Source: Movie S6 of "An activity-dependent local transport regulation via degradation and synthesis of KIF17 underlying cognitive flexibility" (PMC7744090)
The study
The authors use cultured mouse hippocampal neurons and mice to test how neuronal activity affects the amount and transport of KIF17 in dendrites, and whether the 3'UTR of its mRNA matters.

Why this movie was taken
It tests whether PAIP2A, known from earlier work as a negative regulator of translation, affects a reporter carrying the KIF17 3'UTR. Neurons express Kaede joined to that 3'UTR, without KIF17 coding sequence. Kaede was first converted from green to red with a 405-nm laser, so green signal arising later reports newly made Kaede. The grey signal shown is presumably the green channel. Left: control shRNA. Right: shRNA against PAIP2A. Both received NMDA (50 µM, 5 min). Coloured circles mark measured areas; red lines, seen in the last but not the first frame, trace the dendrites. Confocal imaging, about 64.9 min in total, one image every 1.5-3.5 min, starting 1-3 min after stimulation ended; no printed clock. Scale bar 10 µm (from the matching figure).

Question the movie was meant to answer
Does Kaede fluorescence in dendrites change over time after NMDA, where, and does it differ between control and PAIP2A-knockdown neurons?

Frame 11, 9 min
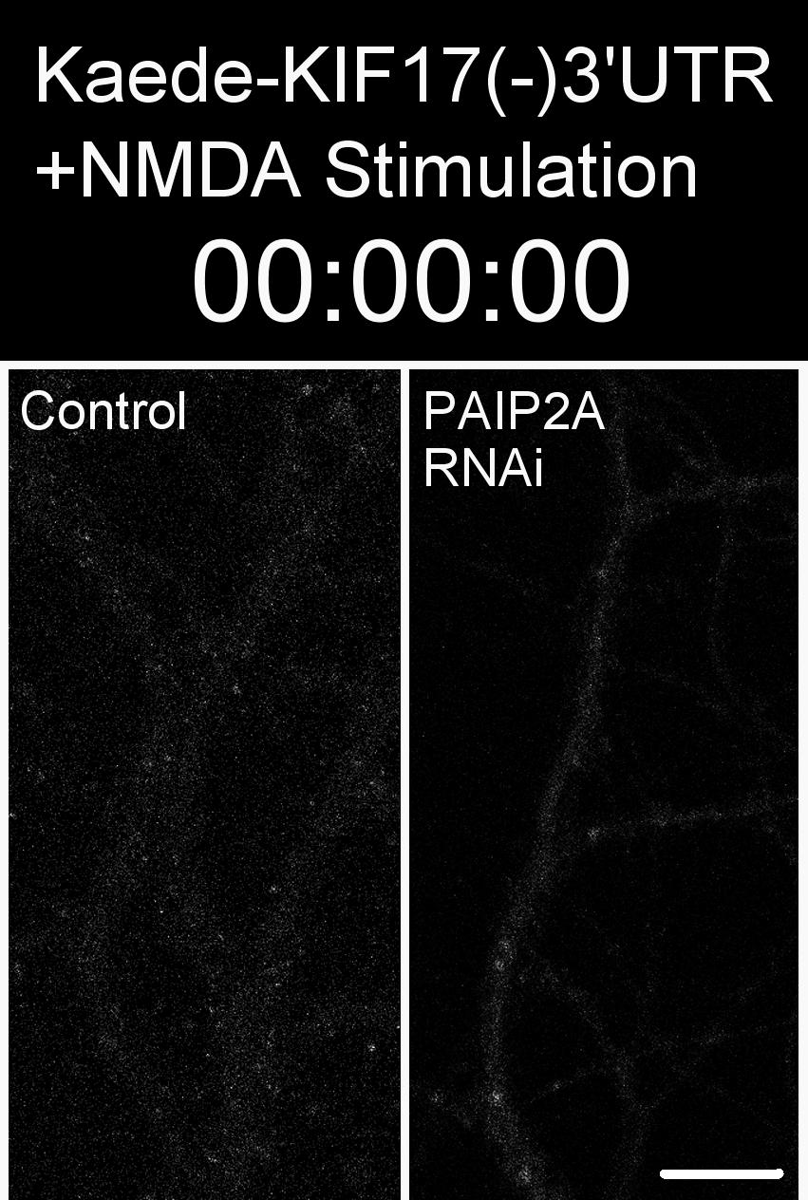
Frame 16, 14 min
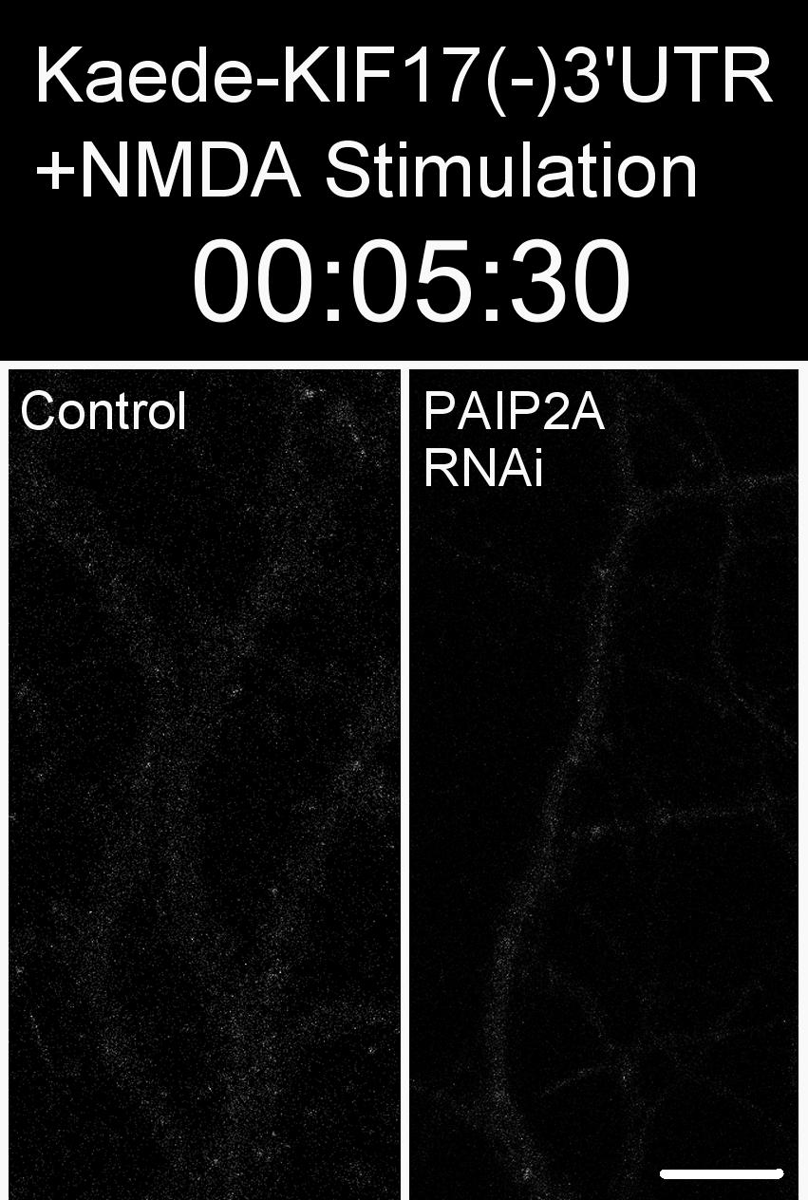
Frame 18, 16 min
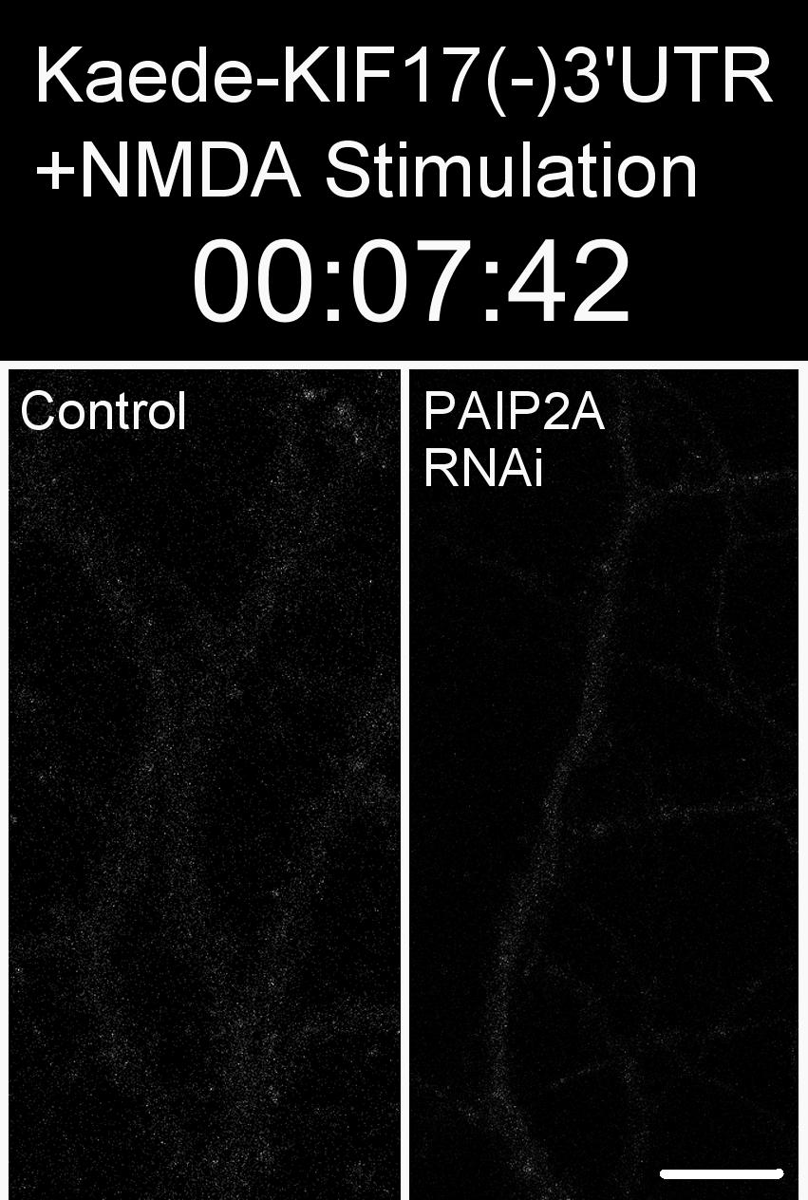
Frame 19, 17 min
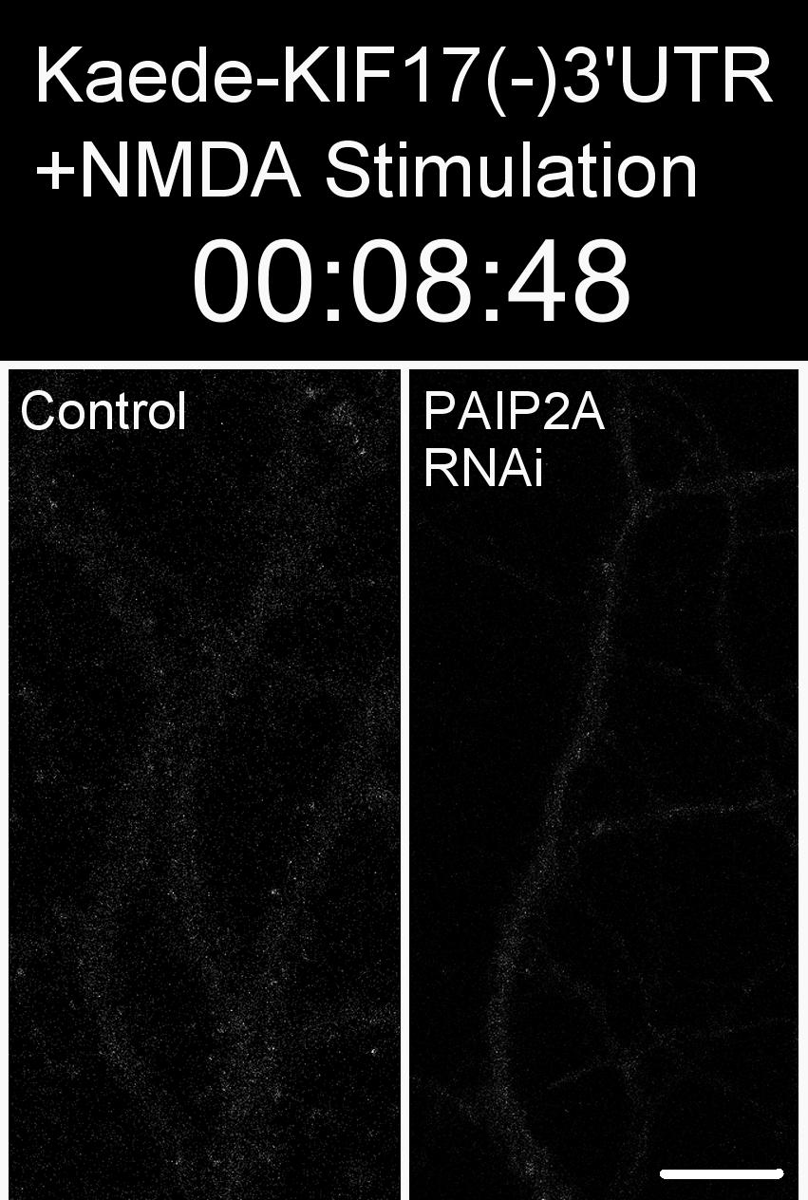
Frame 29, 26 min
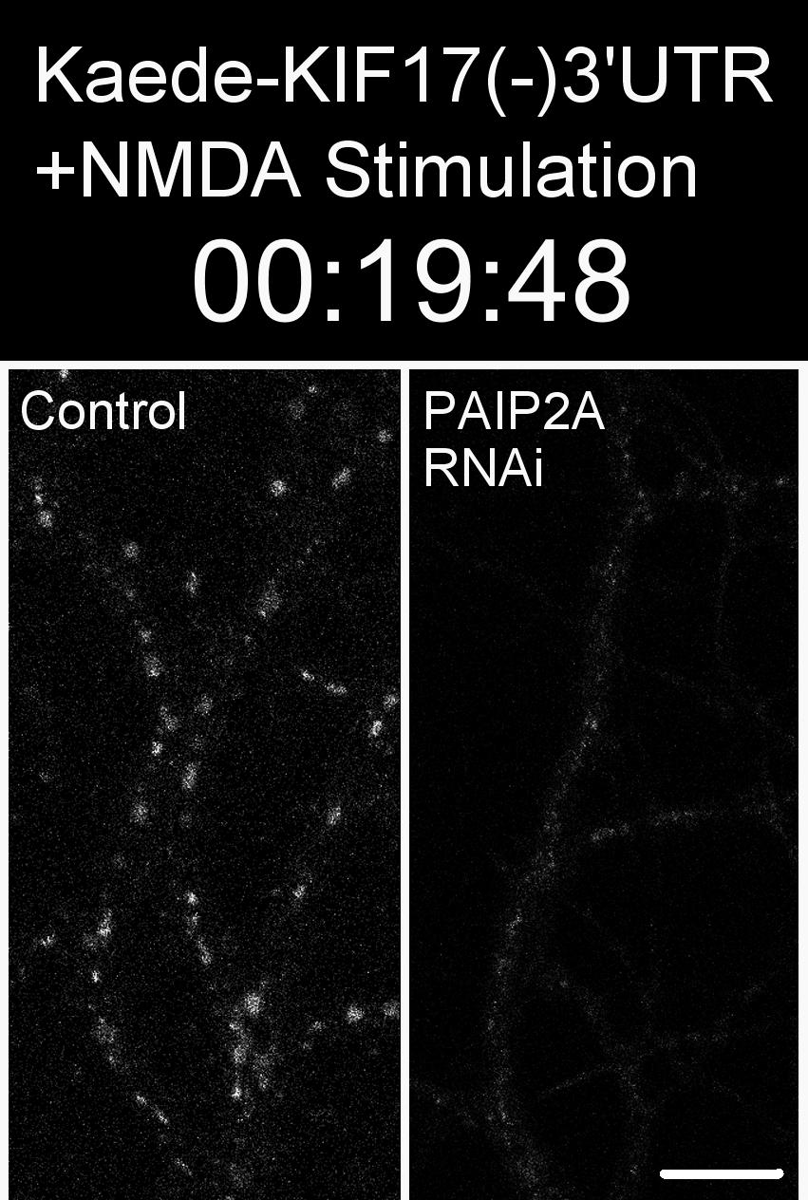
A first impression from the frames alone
Thin axial threads break into stationary rods and spots, as mitochondria do under calcium stress. Frames: the faint signal is a broad band until 8:48 on the clock. It is then dominated by threads much narrower than the later-traced shafts, and these break into discrete spots within minutes. The spots stay put, with dim stretches between them inside shafts drawn smooth. Knowledge: soluble Kaede should fill the shaft and spread. Dendritic mitochondria are narrow, axial and largely stationary, and can fragment and round up after strong NMDA exposure. Oxidised mitochondrial flavoproteins fluoresce weakly in the green. Inference: some of the green signal could be mitochondrial flavoprotein, or Kaede associated with mitochondria, rather than freely soluble new Kaede. My notes did not consider this. NMDA-triggered ER fission or Kaede clumping are alternatives. The companion anisomycin recording argues against a purely autofluorescent source, unless the blocker also changes metabolism.

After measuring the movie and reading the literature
Thin internal threads appear suddenly, then bead
In one NMDA-treated control neuron, a thin glowing central thread appears in all four measured branches within about one minute and turns into mostly stationary spots and rods one to three minutes later; what the thread is was not tested.

No marker was imaged, so what the thread is remains untested. What is seen comes from one control neuron with four traced branches.

For nine minutes its dendrites glow faintly and broadly. Between 8:48 and 9:54 a thread about 1 µm wide appears; 60 of 81 one-micrometre bins switch on in that frame. Over the next minutes the thread breaks: lengthwise variation rises 2.2 to 3.7 fold in four of four branches by frame 23. The resulting spots and rods, median 1.7 by 1.0 µm, mostly stay put, though one rod slides several micrometres. Shaft signal rises 1.6 to 1.9 fold in two frames and then levels off. The first reader's observation holds, with onset at frame 20 and with the broad shaft signal still present beneath the thread in four of four branches.

A focus change is less likely but not excluded. The PAIP2A panel also brightens and becomes grainier at frames 19 to 21, and old specks fade; on the other side, its shaft does not narrow and the panels share none of the other jumps.

By eye, streaks followed by spots recur in S4 and in two panels of S5, two of five movies opened, and fast rises were measured in S4 and the lactacystin panel. S2 rises gradually and S3 shows no resolvable thread. Unstimulated and anisomycin recordings lack it.

Pure mitochondrial autofluorescence, part of the first reader's suggestion, is unlikely: reporters with a control UTR, Kaede alone and Kaede-KIF17 coding region stay flat after NMDA. An association with mitochondria remains possible. NMDA breaks continuous ER into stationary vesicles and shortens and thickens mitochondria about ten minutes after its start. In that last study a green CaMKII probe turns string-like and then clusters before mitochondria change, so protein condensation, close to the authors' aggregation account, is nearly as likely. I put an axial organelle at about 45% and condensation at about 37%.

The paper plots the step in Fig. 5E and describes stationary aggregates; I did not find the thread stage discussed. Its five-dendrite mean rises gradually (Fig. 5F), so the step should not be generalised from this neuron. The use of the finding is a caution: here, part of the reporter's pattern, and perhaps of its brightness, may follow a sudden event and not steady local accumulation. Far-red mitochondrial and ER markers with Kaede would decide it.

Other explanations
(1) Kaede condensing or aggregating in the shaft, the authors' account, about 37%. For: tetrameric Kaede said to aggregate, bleached stretch did not refill; string-then-cluster redistribution of GFP-tagged CaMKII after NMDA. Against: does not by itself explain a 1-µm axial thread first. (2) Focus change or correction at frame 20, about 9%. For: PAIP2A panel brightens and becomes grainier at frames 19-21; old specks fade. Against: broad component stays in 4 of 4 branches, background flat, PAIP2A shaft does not narrow, other jumps not shared. (3) Pure mitochondrial flavoprotein autofluorescence, about 4%. Against: flat with control UTR + NMDA (S7G-I), Kaede alone + NMDA (S6B-D), Kaede-KIF17 coding region (S8A-B), and anisomycin. Caveat: brighter Kaede could mask it, and untransfected cells were not found. The flat red channel (S6G-I) does not exclude flavin. (4) Beading of the whole dendrite, about 4%. Against: broad shaft signal persists; but no membrane marker. (5) Other, about 1%.

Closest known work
Nearest: PMC4368532 (opened, passages): after NMDA, green Camui (CaMKII) goes from homogeneous to string-like to small clusters in 7-8 min, mitochondria shorten and thicken at about 10 min. Same: sequence and time scale. Differs: CaMKII, mainly somata, no new-synthesis reporter. Second: PMC2668765 (opened, passages): NMDA or glutamate breaks continuous ER into stationary vesicles, reversible. Differs: ER lumen marker, 100 µM NMDA, no rise in signal. Abstract only: PMC12502544 (dendritic beading), PMC9313431 (abrupt mitochondrial depolarisation on glutamate). Left as new: the thread-then-spots stage in a Kaede 3'UTR reporter, in one measured neuron. One Kaede search found no match, which is a limited search.

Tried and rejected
Duplicated frames, drift, saturation. Focus change: mostly, not fully, rejected; broad-component fits argue against it, the speck test was inconclusive and the PAIP2A panel's small change at the same frames argues for it. Pure autofluorescence. S5 granularity was dominated by pixel noise (anisomycin about 65 throughout), so break-up there is by eye only. PAIP2A spot density did not rise, so its 'speckling' is weak.

